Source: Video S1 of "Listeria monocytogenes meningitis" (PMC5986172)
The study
A one-page clinical video report of a 79-year-old woman with fever and headache. Her cerebrospinal fluid was cultured and grew blue-gray colonies of gram-positive bacilli, identified as Listeria monocytogenes. The authors discuss how looking at live bacteria under the microscope, along with Gram staining, can help before confirmatory microbiological tests.

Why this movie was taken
It is the report's only video and shows the patient's bacteria, a clinical isolate, by light microscopy. It is a single panel with no fluorescent marker; no stain, treatment or control is mentioned for it. The small bright or dark specks and short rods lie on a uniform gray-mauve background; the paper does not say which individual objects are bacteria or debris. The preparation, medium, temperature, magnification and frame interval are not stated, and no clock is printed. The scale bar at lower right reads 200 pixels (in Japanese), so the physical scale is unknown. Many of the file's frames are repeats (about 406 distinct of 957).

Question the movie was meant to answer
Do the live bacteria move and, if so, what is the character of their movement?

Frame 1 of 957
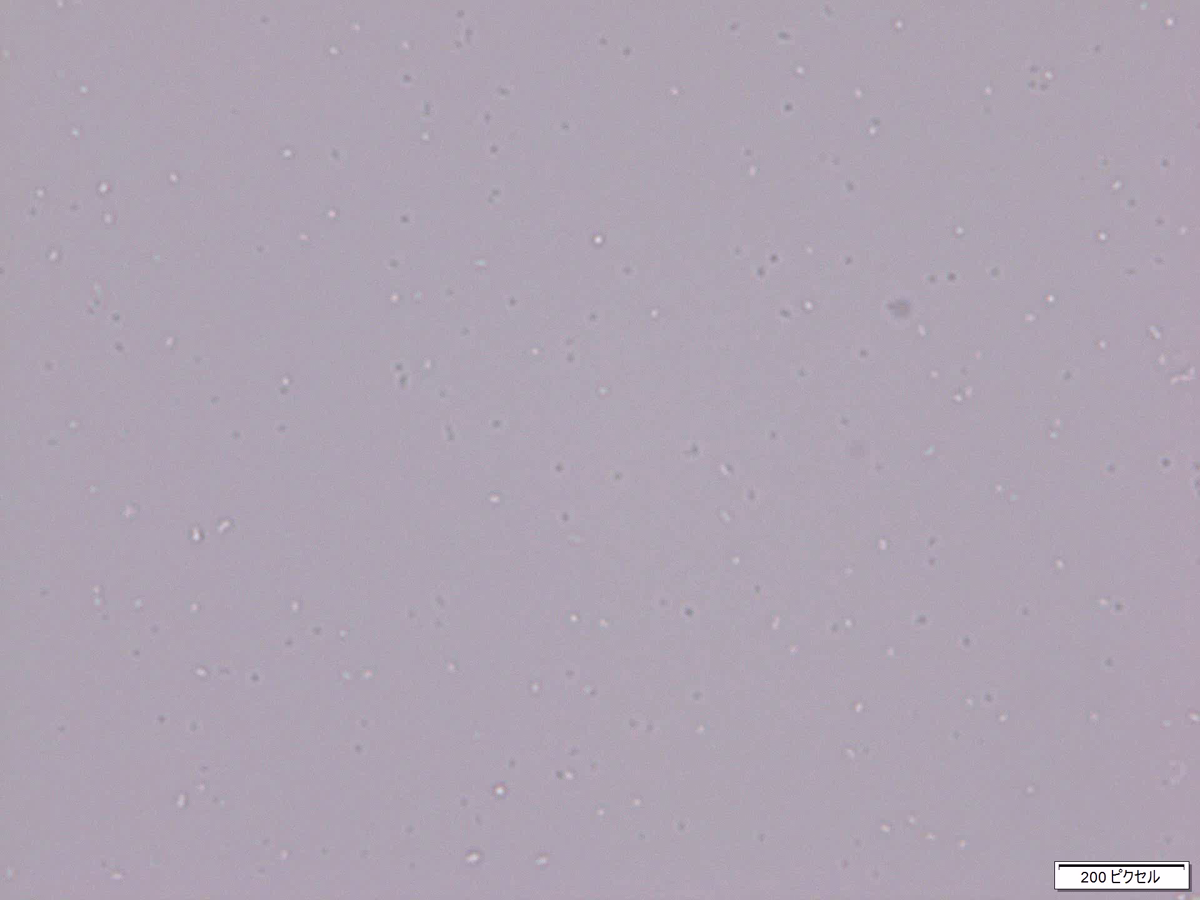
The system is a thin suspension of a patient's *Listeria monocytogenes*, a short gram-positive rod that reached the meninges. In other work, this species swims with a few flagella spread around the cell body. Rotary motors powered by the ion gradient across the membrane turn them, and chemotaxis signalling switches runs to reorienting tumbles, giving the classic "tumbling motility". Flagellin is typically made at or below about 30 °C. Near 37 °C the repressor MogR shuts it off in many strains, so growth temperature, not stated here, matters. The actin-tail movement used inside host cells needs host cytosol and should not operate in free fluid.

The movie asks whether these cells propel themselves. Swimming should carry individual cells along their own paths with abrupt turns, whereas Brownian motion jiggles every small particle and flow carries neighbours together.

At this moment the population is sparse and dispersed, mostly single specks with some short rods and close pairs, perhaps recently divided cells. Bright and dark specks side by side probably reflect cells at different depths or tilts rather than live and dead states, which suggests they are suspended in fluid. Some may be debris. One still frame cannot show motility.

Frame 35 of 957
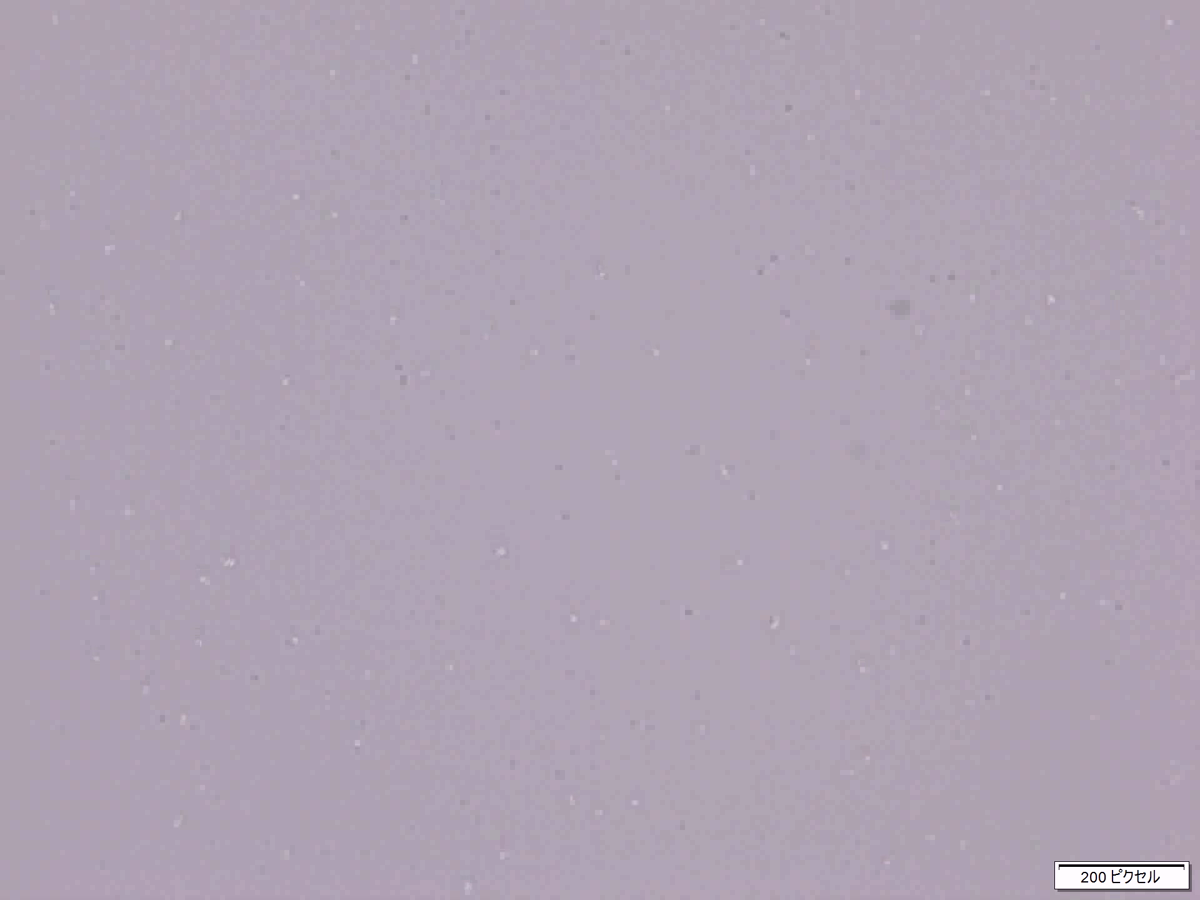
The suspended cells are mostly being carried along by their fluid. Many of the bright specks travel in roughly the same direction, toward the scale-bar edge of the field. Two neighbouring rods near the opposite side move together, and a single cell near the centre advances almost in a straight line, without obvious pauses or sharp turns. Displacements differ among cells, probably because slow flow varies with depth, although weak swimming could add to it. None of these paths clearly shows flagellar run-and-tumble movement.

Nearly all dark specks, and some bright ones, hold their positions, so they are probably cells or debris stuck to glass, or dirt in the optics. This corrects the first note: contrast does not show that every speck is suspended.

Many specks grow fainter as compression smooths the image, so their disappearance cannot be read as lysis or departure. Swimming would have to show as cells crossing or opposing this shared drift.

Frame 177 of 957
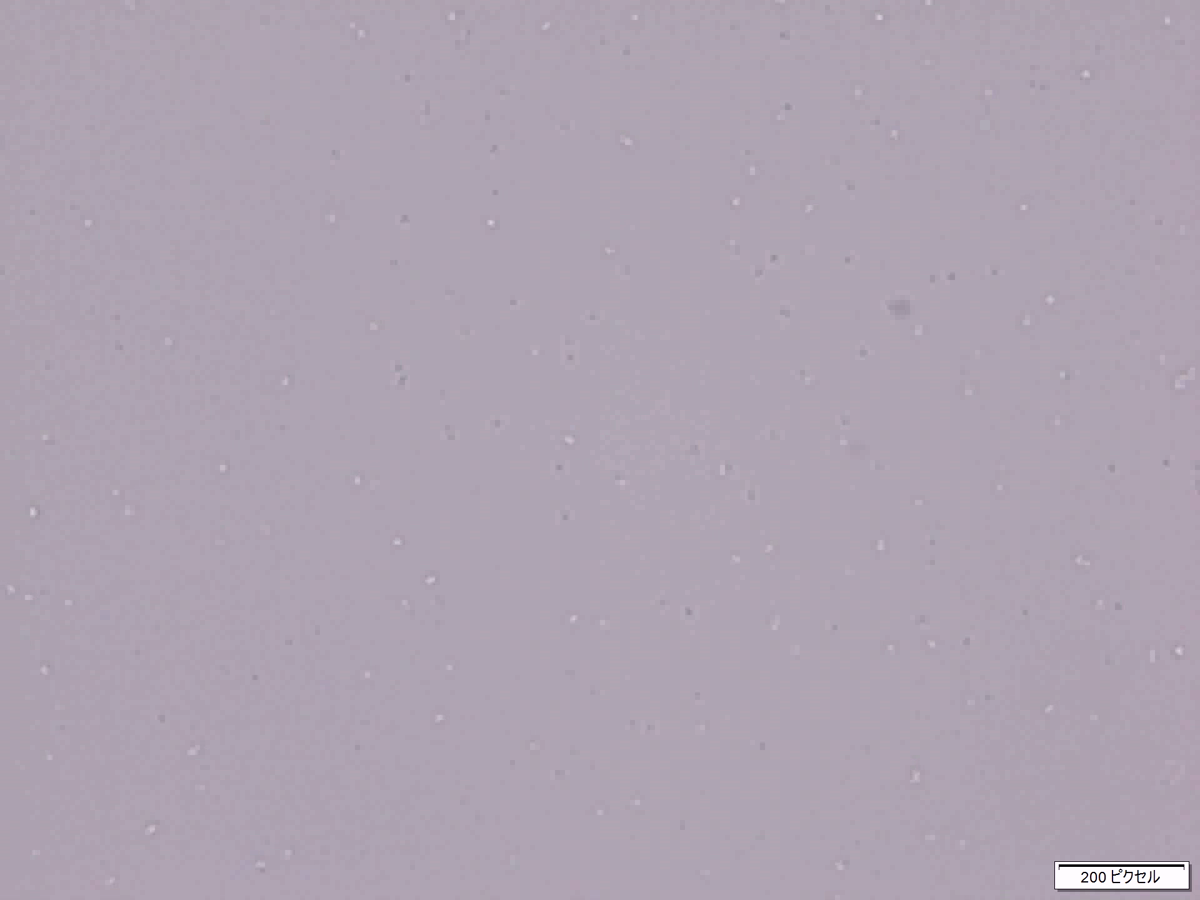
The suspended cells keep drifting steadily toward the scale-bar edge, so the fluid is carrying one set of cells past while a fixed set stays put. Cells in both halves of the field share this course and gradually add a small component away from the bar's side. A typical cell is carried about a fifth of the field's height. Most of the clearest bright cells near the centre have therefore left their places, and others now occupy previously empty fluid, at roughly similar density. This fits passage through the field or the focal plane, not growth or death. Such a long, slow, shared drift points to a current rather than independent swimming, although heavy compression in this stretch hides small steps and sharp turns.

Nearly all the dark specks, the two larger smudges and several bright specks, including a close pair below the centre, keep their positions. Free bacteria would be displaced by Brownian motion over time, so these are probably adherent cells, debris or dirt in the optics. That strengthens the earlier reading that only some of the specks inform the motility question.

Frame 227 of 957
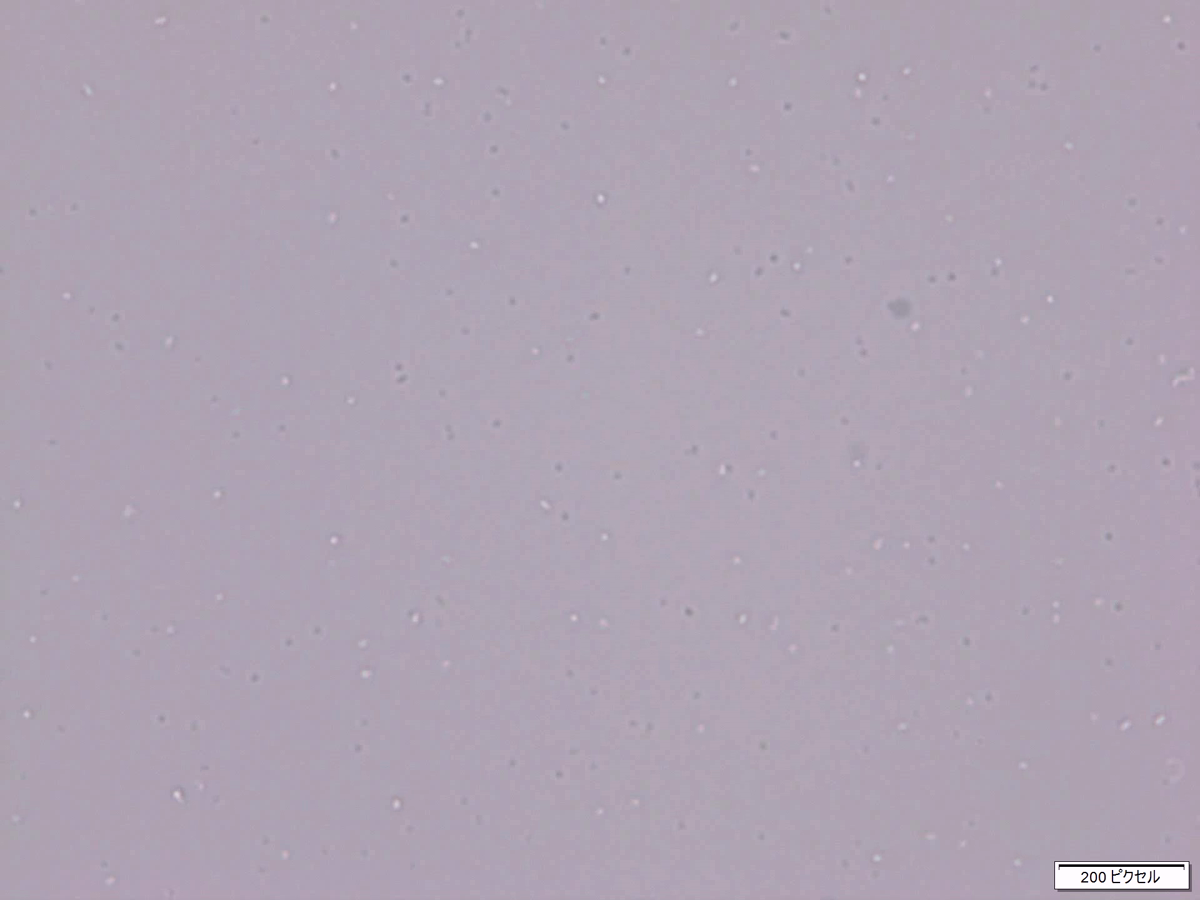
The suspended cells are still being carried by moving fluid, and this interval favours flow over swimming. Four bright cells near the centre can be followed throughout. They all travel toward the scale-bar edge, then veer together away from the bar's side, while bright cells far from them shift the same way. A simultaneous bend points to a change in the current, because flagellar tumbles should reorient each cell independently. Path lengths differ more than twofold, probably because cells sit at different depths and fluid near the glass moves more slowly. This also makes drift the likelier cause of the earlier exchange of cells.

One central rod seems to change orientation as it travels, which rotational Brownian motion or shear could explain without a motor. Such unequal paths also argue against simple stage movement, which would carry every cell equally; the unmoved specks support that only if they lie on the glass rather than in the optics. Weak swimming could still hide within the drift, but none of the followed cells clearly runs against it.

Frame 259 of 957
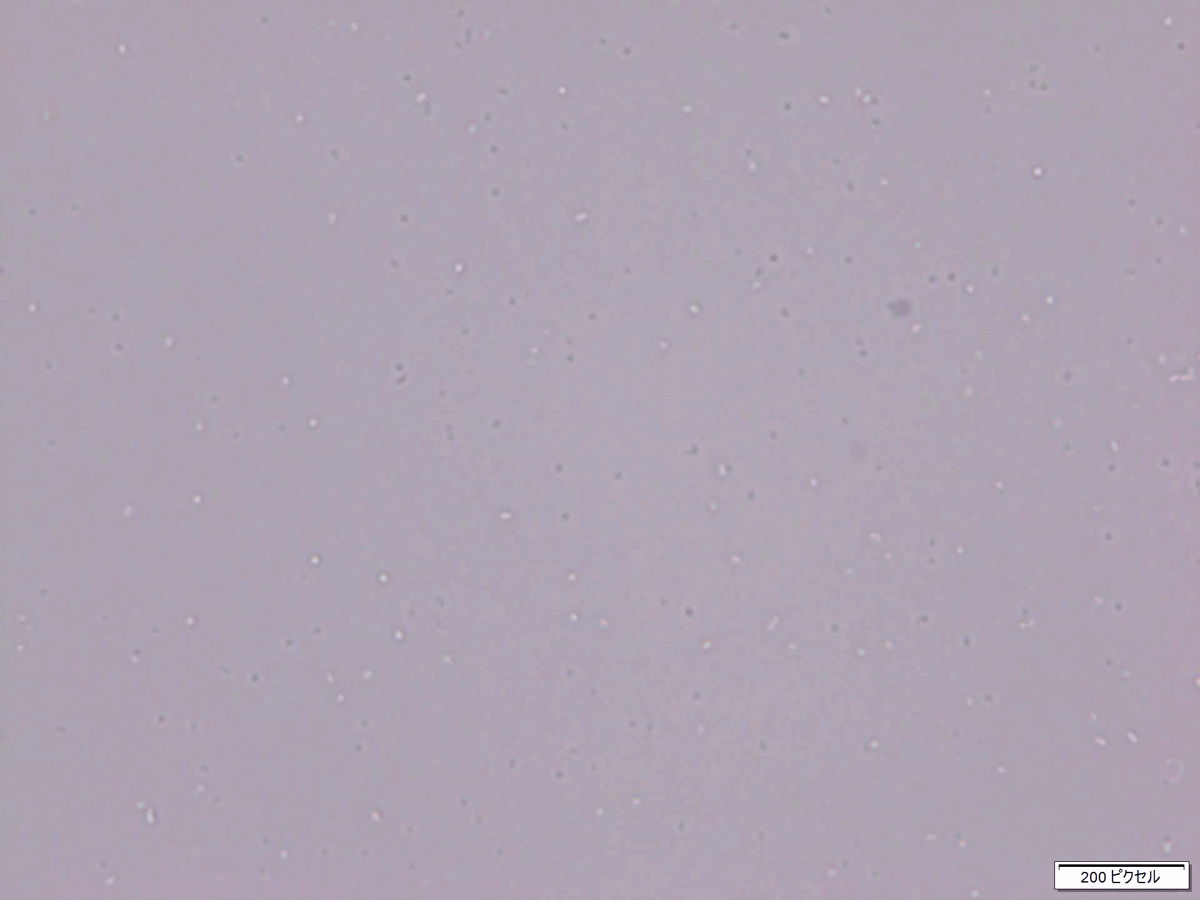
The suspended cells are still moving mainly with their fluid, and the current has kept turning. Cells across the field travel toward the scale-bar edge and, increasingly, away from the bar's side, continuing the bend seen earlier. Such a shared turn suits changing flow better than flagellar tumbling, and no cell I can follow runs against it.

Displacements still differ about threefold. One of the fastest cells begins faint, below and left of centre, and sharpens as it advances, so it is probably changing depth as well as position. That supports suspended cells occupying different fluid layers, though swimming could also carry a cell between depths.

Several rods reorient as they drift: one above centre changes from a compact spot to an elongated profile. Rotational Brownian motion or shear could turn rods this small without motors, since no burst of travel clearly follows the turns. Displacements this unequal again argue against stage movement, which would shift all cells alike.

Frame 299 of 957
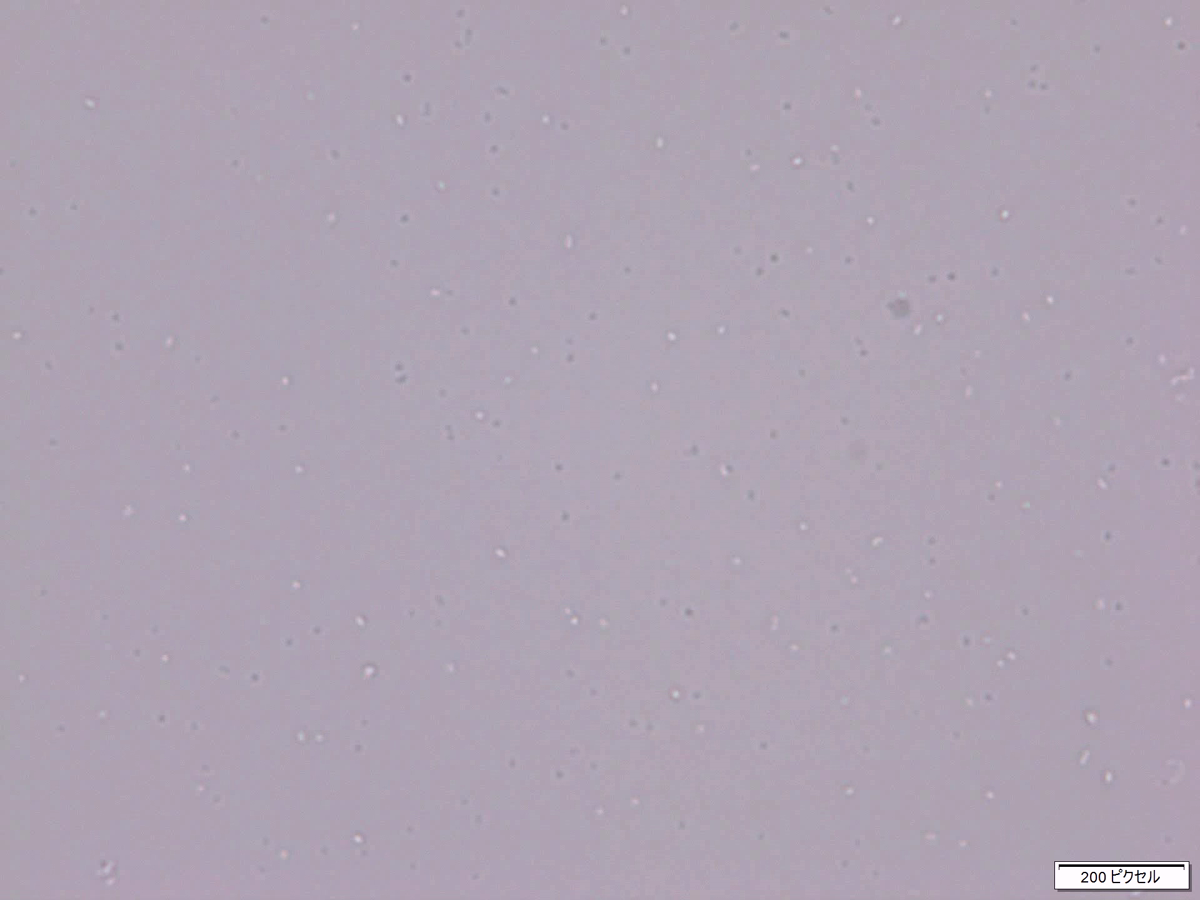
The current turns back toward the scale-bar edge while still carrying the suspended cells away from the bar's side. In the first part cells in both halves of the field move about as much sideways as toward that edge; from about midway they head mainly toward it and travel somewhat faster. This shared change again suits flow. None that I can follow reverses or runs persistently across that direction.

Steps within the drift are uneven. One slow cell left of centre barely advances during the first half and then moves on as the current turns, and at least one other slow cell does the same, while faster neighbours keep travelling. Slower fluid near the glass plus Brownian jitter probably explains it, but brief weak swimming remains possible.

Two close bright cells below it travel together while the line joining them swings from steep to nearly level. They could be a linked pair turning in shear, or separate cells in layers of different speed. A small cluster nearer the lower edge moves farther than most followed cells and stays together, suggesting attached or unseparated cells.

One drifting cell comes to overlap a fixed speck. The merged spot is therefore no evidence of division, and adhesion cannot be judged yet.

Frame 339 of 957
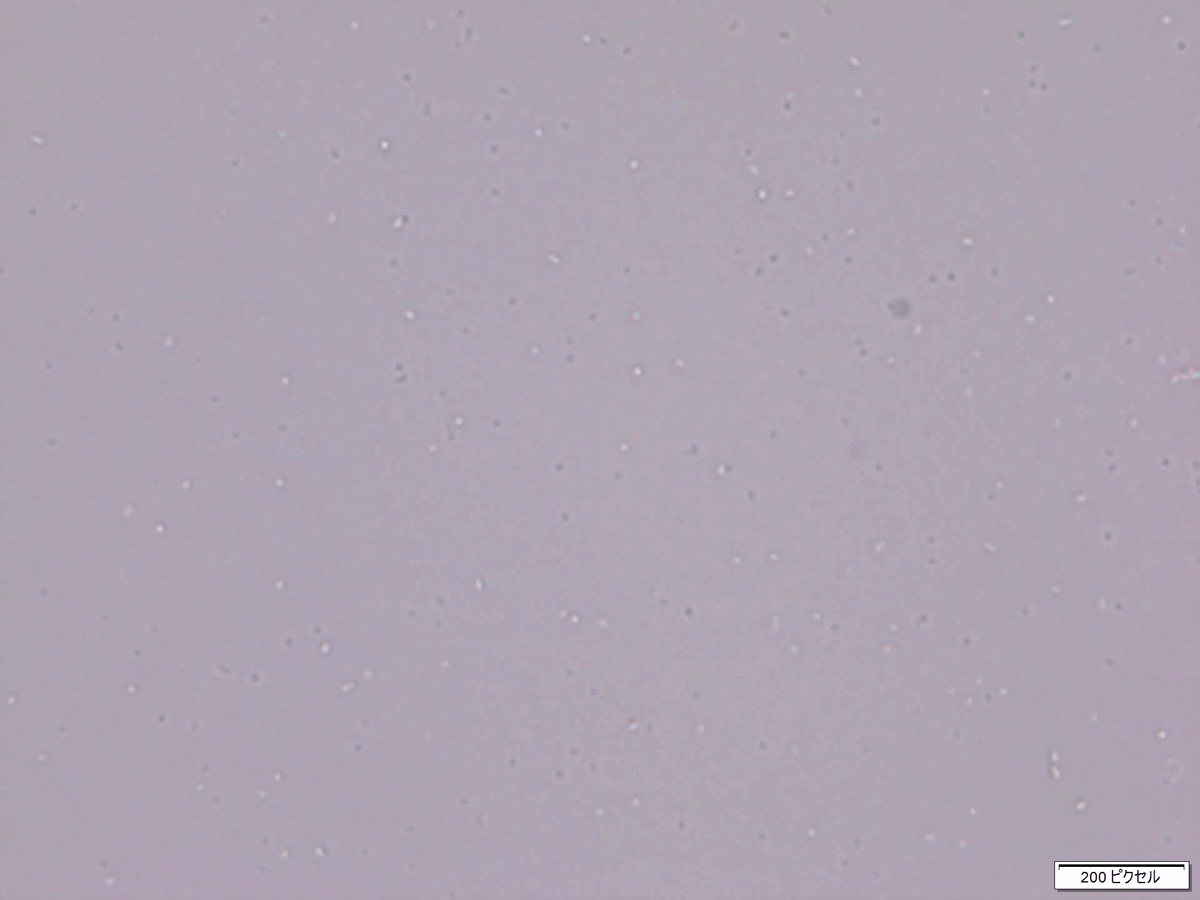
The fluid still carries the suspended cells toward the scale-bar edge and away from the bar's side, in widely separated parts of the field. Left of centre, most followed cells first head mainly toward the bar's edge and then more sideways. That shared bend again suits a changing current better than independent flagellar tumbles. One neighbour instead heads more toward the bar's edge late on. Brownian motion or local flow probably explains this, though weak swimming is not excluded.

A bright cell overlapping a fixed speck in the lower part of this area slides off and leaves the speck behind. This looks like division, but is a passing overlap, so the cell did not adhere firmly.

The travelling pair below it keeps turning, its line now oblique. Because the gap widens and then narrows, two separate cells in neighbouring fluid layers now seem likelier than a rigidly linked pair, although tilt in depth could also change the apparent gap.

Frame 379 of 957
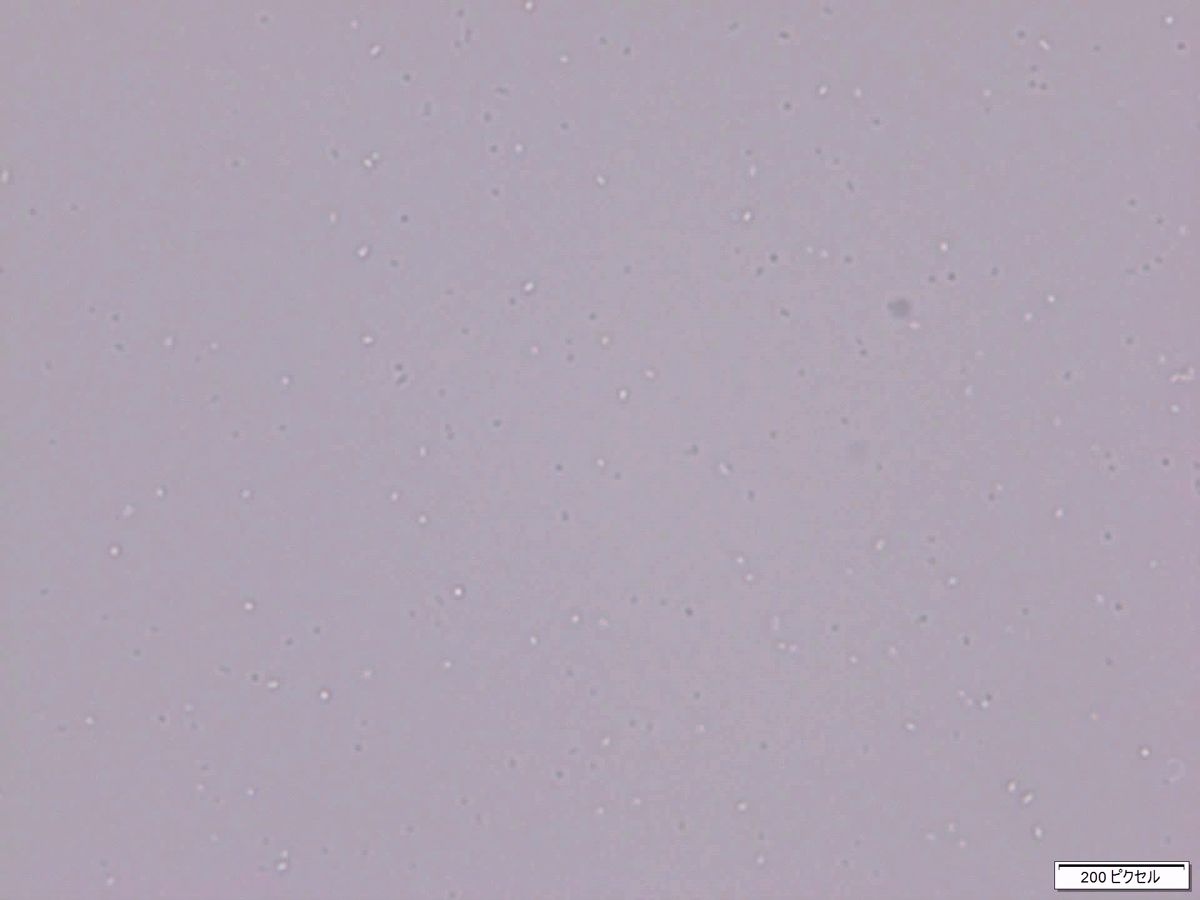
The suspended cells remain passengers in the fluid. Widely separated cells all travel obliquely toward the scale-bar edge and away from the bar's side, and left of centre the sideways part now dominates. None that I can follow makes a sustained run against this shared direction, so flow still explains most of the travel.

In the lower part of this area, the cell that slid off the fixed speck and a close neighbour behave independently. The neighbour advances more than twice as far, and the line between them swings toward level as the gap grows slightly. Independent cells in fluid layers of different speed explain this better than a linked pair. The slower rod changes from elongated to compact, probably by tipping on end, without a burst of travel. The turning pair farther down also separates before one member fades.

Near the scale bar, two close rods travel together, but their spacing opens by about a third and then closes again, while each rod turns its own long axis independently of the line between them. Joined cells would turn as one body, so these are probably separate rods in neighbouring fluid. None of these rotations requires flagella, though weak swimming remains possible.

